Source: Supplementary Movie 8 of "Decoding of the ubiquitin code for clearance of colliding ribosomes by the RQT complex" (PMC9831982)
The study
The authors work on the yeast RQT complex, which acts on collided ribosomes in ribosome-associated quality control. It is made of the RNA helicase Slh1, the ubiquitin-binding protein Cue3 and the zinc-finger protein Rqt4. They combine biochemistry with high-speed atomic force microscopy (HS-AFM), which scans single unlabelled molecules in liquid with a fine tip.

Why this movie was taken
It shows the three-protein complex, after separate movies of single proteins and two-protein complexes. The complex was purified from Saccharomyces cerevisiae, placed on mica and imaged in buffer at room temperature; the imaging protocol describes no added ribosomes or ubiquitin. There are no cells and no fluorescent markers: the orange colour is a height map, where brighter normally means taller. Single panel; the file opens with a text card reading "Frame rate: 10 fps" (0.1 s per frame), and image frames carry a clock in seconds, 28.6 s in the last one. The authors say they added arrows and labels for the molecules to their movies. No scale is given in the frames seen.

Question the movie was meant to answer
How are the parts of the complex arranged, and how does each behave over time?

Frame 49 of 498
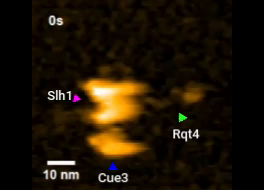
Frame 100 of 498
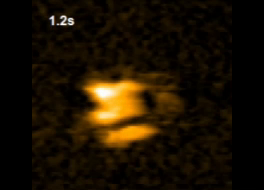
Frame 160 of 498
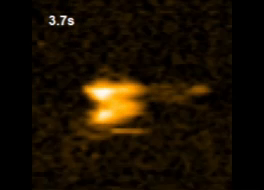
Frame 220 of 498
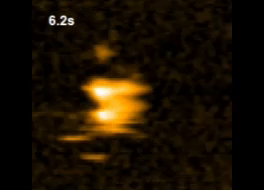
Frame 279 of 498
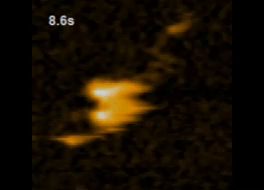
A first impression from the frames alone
Cue3 and Slh1's N-terminal arm look like one moving mass in the first segment and two separate masses in the second, as if Cue3 changes its foothold. Seen: from 0 to 9 s, most scans show a single tall mobile mass at Slh1's end (1.0, 2.2, 6.0, 7.7, 8.2 s), with no steady second lump. At 23.6-23.8 s the labelled arm and Cue3 appear separately, then a bridge forms. By 24.1 s the bridge is a stub plus a round Cue3. From 24.7 s one lump stays at Slh1's end while Cue3 sits on the flank, about 28-30 nm apart at 25.8 and 28.6 s (my estimate from the scale bar). Known from the notes: the human helicase's N-terminal region holds the Cue3 homologue, whereas in ribosome-bound yeast RQT Cue3's N-terminal domain sits between the cassettes. Inference: the movie may catch Cue3 moving from an arm-carried state to a core-associated state, which would reconcile the two structures. Alternatives: a long linker still joins arm and Cue3, or the arm was only hidden in the early streaks. The transition may lie partly in the missing 13.5 s.

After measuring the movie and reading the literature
Cue3 moves between Slh1's arm and flank
In each of the two filmed single molecules that contain both parts, the protein Cue3 is sometimes next to the floppy arm of the helicase Slh1 and sometimes apart from it on the helicase's side; whether its attachment point changes was not tested and cannot be told from these films.

The foothold claim was not testable here: the root of Cue3 is never resolved, there is no film of Cue3 with arm-less Slh1, and only two molecules carry both parts. What the films do show is a change of position.

The RQT complex has a rigid two-lobed helicase, Slh1, with a floppy N-terminal arm, a globular partner Cue3 and a stringy Rqt4. The first reader saw one mass at Slh1's end early and two masses later. The core is the same throughout (correlation 0.997), so this is one molecule. The 'one mass' part holds only as a bare majority: 45 of 85 early scans give one component against 6 of 52 later, and some early scans clearly show two pieces. The location shift is firm: mobile volume moves from the base (218 against 10 on the flank) to a split between base and flank (61 and 151). The move is on screen: Cue3 swings from the lower right at 23.2-23.5 s to the flank, settling slightly above the core's mid-line from 26.8 s. Fig. 3l shows the base state as late as 18.8 s.

Is the arm inside the early mass? The early mass exceeds the later flank Cue3 by 20-43%, but that is weak. In Movie 6 the total mobile volume rises by 33% when Cue3 leaves the flank, so core masking alone could produce such an excess. An arm hidden on the core or in streaks is a live rival.

Movie 6 (Slh1 with Cue3, no Rqt4) gives one supporting event. The arm is a low lump apart from Cue3; for 5 of 141 scans, 12.6-13.0 s, a single tall mass occupies the base and the flank is nearly empty; then two pieces return. Tall base readings also occur in two earlier scans where the arm is still separate, so the event rests on shape, not height. Sampled frames of Slh1 alone and Slh1 with Rqt4 show no such mass, as expected without Cue3.

Cryo-EM of ribosome-bound RQT places Cue3's first 297 residues between the cassettes and leaves the rest flexible; the human arm clasps the Cue3 homologue. Either anchor could give these images. I favour a tethered globule that swings (about 60%) over a change of anchor (about 12%).

The paper prints both states and labels the arm and Cue3 apart, but the passages I read describe no switch. What is left as new is modest: the move followed scan by scan, and one brief merging event. The tests needed are Cue3 on arm-less Slh1 and arm-Cue3 distance in many uncut recordings.

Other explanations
1. Arm hidden or lost in streaks during segment 1: about 20%. For: in Movie 6 the base volume is only 36 during the first 1.3 s and a detached lump is found in 67/141 scans; segment 1 is heavily streaked; mask release can explain the volume excess. Against, weakly: whole-object volume ratio 1.00 (0.97-1.02), whereas a missing arm (58 nm3 in Movie 1, another tip) would lower it by only about 4%.
2. True foothold change, from arm-clasped to core-bound: about 12%. For: both arrangements are known, in the human pair and in ribosome-bound yeast RQT; the arm is left behind. Against: the root of Cue3 is not resolved; Cue3 beyond residue 360 and its CUE domain are flexible in cryo-EM, so one fixed anchor suffices; the Movie 6 event lasts about 0.5 s, short for breaking and remaking a clasp (inference).
3. Tip pushing or mica trapping as the whole cause: about 8%, and a likely contributor. For: Cue3 settles and moves less late in segment 2. Against: the core did not move.
4. Splice of two molecules: very unlikely (core correlation 0.997).

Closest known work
PMC9831982 (source, opened): nearest. Same molecule, both states printed in Fig. 3l. New here: the base-to-flank move followed scan by scan, and the single 5-scan merging event in Movie 6.
PMC9938168 (opened): ribosome-bound yeast RQT; Cue3 1-297 between the Slh1 cassettes; the contact of ASCC2 with ASCC3's N-terminal domain is not observed for Slh1. Differs: static, on the ribosome.
PMC7608686 (opened): human ASCC3 1-207 clasps ASCC2; the helicase region alone does not bind it. Differs: human, static.
Found but not opened: PMC9613687, PMC7042231, PMC5534433, PMC7447978, PMC12583759.

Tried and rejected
Lump counting as the main test: streaks split the mass (40/85 early multiples), so location is used instead. Volume as proof that the arm is in the early mass: withdrawn, because the Movie 6 total rises 33% on merging and the additivity ratio moves from 0.89 to 1.10 with threshold. Splice of different molecules: rejected. Switch wholly inside the movie's gap: rejected, since Fig. 3l shows the base state up to 18.8 s and the move is visible at 23.2-23.8 s. Comparison with the volume of Cue3 alone (Movie 4): not run, because its tip and height scale differ; this was one of the reader's refutation tests and remains open.

